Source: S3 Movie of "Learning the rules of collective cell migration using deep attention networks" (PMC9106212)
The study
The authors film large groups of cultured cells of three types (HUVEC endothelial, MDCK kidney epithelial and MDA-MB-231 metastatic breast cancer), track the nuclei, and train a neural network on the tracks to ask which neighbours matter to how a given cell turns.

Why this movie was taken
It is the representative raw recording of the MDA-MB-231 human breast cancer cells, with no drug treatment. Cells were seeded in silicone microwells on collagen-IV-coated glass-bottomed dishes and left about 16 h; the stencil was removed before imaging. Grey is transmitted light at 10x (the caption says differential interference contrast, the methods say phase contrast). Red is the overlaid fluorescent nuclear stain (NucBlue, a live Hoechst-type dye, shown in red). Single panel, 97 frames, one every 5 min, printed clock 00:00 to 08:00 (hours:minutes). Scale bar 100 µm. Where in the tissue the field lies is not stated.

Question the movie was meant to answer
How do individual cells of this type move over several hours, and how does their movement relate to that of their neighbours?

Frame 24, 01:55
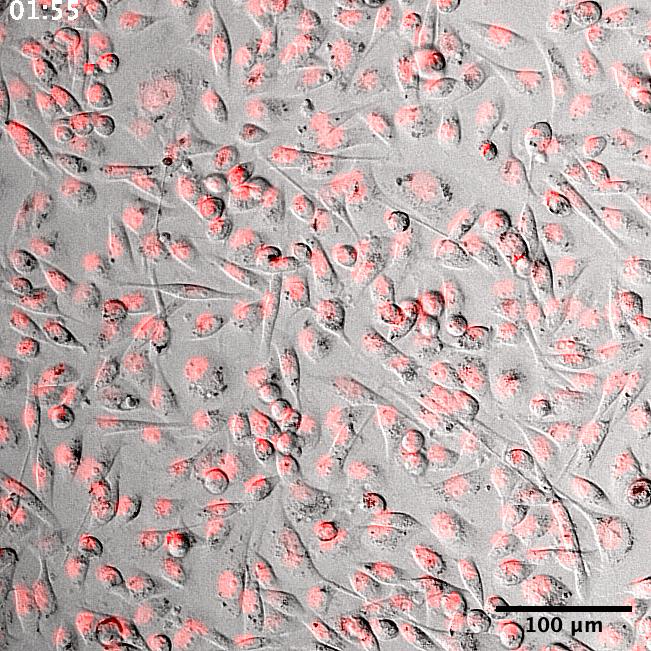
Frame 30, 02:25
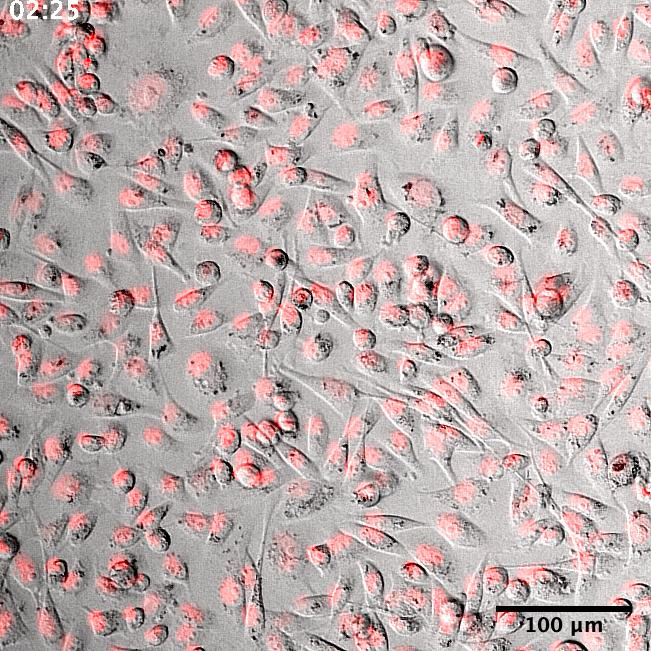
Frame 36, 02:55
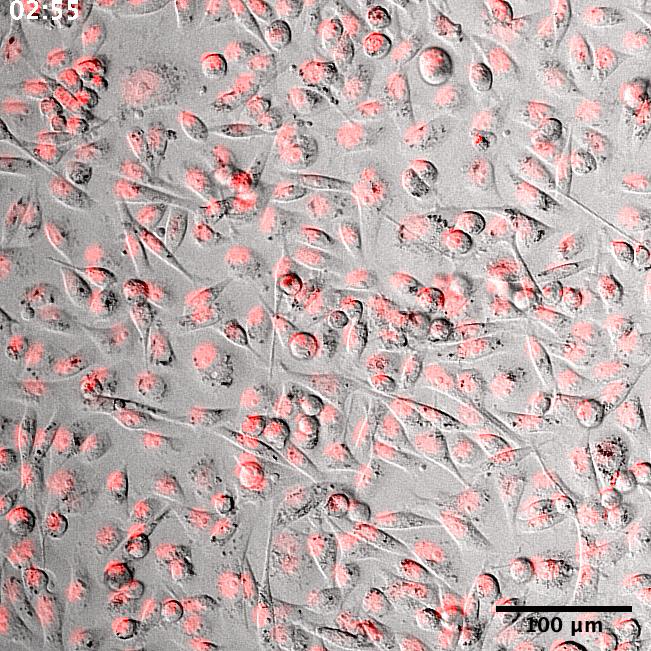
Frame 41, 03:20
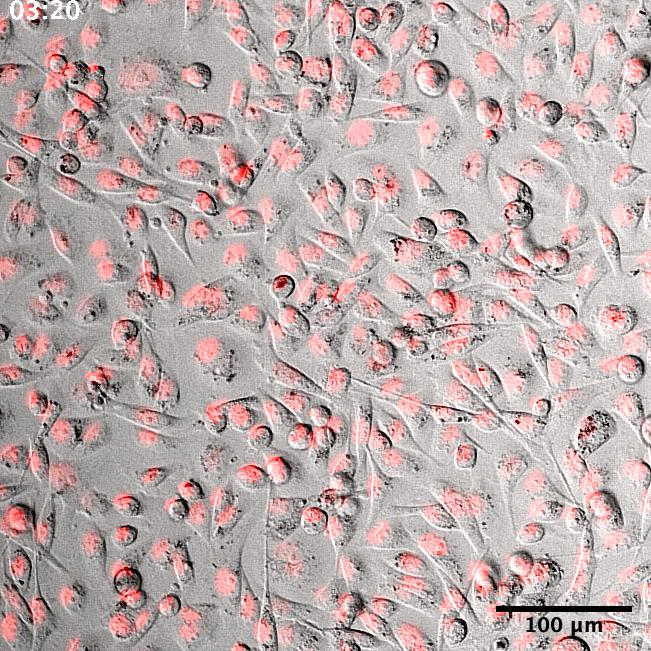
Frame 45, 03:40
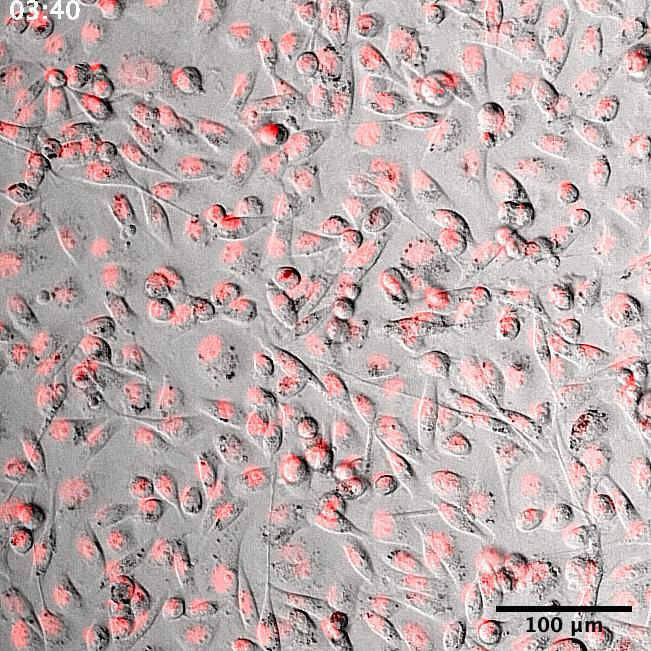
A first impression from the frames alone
Rounded cells repeatedly gather on or beside very broad, flat cells. Seen: bright round cells cluster over or beside the upper-left flat cell (about 05:00-07:00), beside the left-of-centre granular cell (several times, including 06:45-08:00), against the broad granular cell near the centre (04:30, 05:30, 07:00), and beside another flat cell below the centre (04:20-08:00). Each case is recorded separately in the notes, but no common pattern is drawn. Inference: broad cells may act as hubs, by trapping loose cells on their upper surface, by occupying collagen so neighbours cannot spread, or by secreting an attractant. Chance is a serious alternative because round clumps are common and broad cells cover much area.

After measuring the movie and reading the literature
Round cells do not favour broad flat cells
In a crowd of breast cancer cells, round cells once piled onto one very broad flat cell for about three hours, but counted over the whole movie round cells were no more common near nine broad flat cells than elsewhere.

First, the limits. Any attraction or trapping is untested here: it would need conditioned medium, co-culture or a z-stack. Dwell times were compared with relocated paths, not with ordinary flat cells. No second movie of these cells exists to test repetition.

The culture is a crowded, mobile layer of breast cancer cells in which spread, spindle and rounded cells mix. The first reader saw rounded cells clustering at a few very broad cells and asked whether such cells act as hubs.

The episodes are real. The most striking concerns the upper-left giant. A clump of round cells stands to its left from about frame 28; the giant's nucleus shifts toward that side, and round cells lie over it from about frame 57 to 86. By frame 93 the nucleus is uncovered. The round cells look blurred and dark red, so they probably sit above the giant; this is inference. Below the centre a stack of round cells lies among several flat cells, and the binucleate giant moves away while the stack remains.

The general pattern is not supported. With a detector trained on hand-marked round cells (recall 0.85, precision 0.60-0.80), I counted round cells around nine broad cells, four of them not named by the reader. Within 26 um the named cells had 0.66 against 0.85 for the same paths placed elsewhere; all nine had 0.52; 0 of 9 exceeded chance in mean count. Ordinary flat cells gave 0.64. A doubling would have been found 96-98% of the time, and the visible pile is found: 2.72 against 0.88. The same giant had almost no round company for four hours (0.14), which argues against a standing attraction.

Some measurements go the other way. The giant's longest stay, 215 minutes, has p 0.01, about 0.09 after allowing for nine cells; the other eight are ordinary. Only 3 of 11 clump events touch a followed broad cell, with 2.2 expected, but they are the three longest-lived, two at this giant and perhaps one clump. From frame 20 on, two named cells lie above chance without reaching significance.

The likeliest account is chance meetings in a line whose cells do not keep off one another. The source paper says as much: S19 Fig and the text infer cells crawling across each other without repulsion. I saw nothing there on broad or rounded cells, though S1, S2, S7 and S12 Figs were not opened. Seven searches showed no report of such hubs. What remains is one long episode on one cell.

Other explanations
1. Broad cells in general attract or hold round cells. About 0.08. For: G1; longest clump events lie at G1 and G4b. Against: no excess in mean count with good power for a 2-fold effect; G1 nearly empty for its first four hours; B7 and B8 empty. Attractant and upper-surface trapping are untested: they need conditioned medium, co-culture and z-stacks.
2. Broad cells occupy collagen so neighbours round up on or beside them. About 0.05. Against: counts are at or below chance at 26 um and at chance at 37 um.
3. One broad cell, G1, held a clump longer than chance contact would. About 0.3 as a statement about one cell; it can be true alongside the main explanation. For: 215 min, p 0.01. Against: about 0.09 after nine cells; a persistent clump already stood beside it from frame 28, and G1's nucleus had moved about 40 px toward that side, so either partner may have made the meeting.
4. Broad cells keep round cells off. About 0.15. For: nine-cell deficit at 26 um, p 0.005; the four unnamed cells (0.28) are lower even than ordinary flat cells (0.64). Against: named cells equal ordinary flat cells; no significant nine-cell deficit at 50 px (p 0.10).
5. Detector misses stacked cells over broad cells. About 0.1. Against: it finds the G1 pile; thresholds 0.35-0.6 agree for 9 of 9 mean counts. It was trained on two frames and calls some granular cells round.

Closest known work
Nearest opened: PMC9106212 (source): same cells; reports crawling across one another, which covers the overlap at G1; does not separate round from broad cells. What is left over is one long stay on one broad cell, not shown to exceed chance after correction.
PMC11327030 (opened, passages only): MDA-MB-231 become rounder with blebs in dense 3D collagen; same line and rounded state, but 3D and no broad-cell partner.
PMC8435787 (opened, passages only): review of stress-induced giant cancer cells; the passages returned do not mention recruiting round neighbours.
PMC4707518 (abstract only): low-adherent MDA-MB-231 subpopulation; a possible identity for round cells, no link to broad cells.
PMC4690326 (abstract only): giant cells compared with MDA-MB-231 controls, no gathering described.
Seven title and abstract searches showed no paper on round cells gathering at giant cells; a limited search.

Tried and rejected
A sphere-shaped shading template for round cells failed and was dropped. Frame-wise clump association (37% vs 17%) counts the same long-lived clumps many times; per event it is 3 of 11 vs 2.2, but the three touching events are the longest, which I keep as evidence against my reading. Avoidance of broad cells is not claimed, since named cells match ordinary flat cells; that control leaves out flat nuclei within 13 px of a round cell, which lowers its nearest counts. Not run: dwell times beside ordinary flat cells (compared only with relocated paths), and distances from cell outlines (could not be segmented; hand-followed, interpolated nuclei were used).

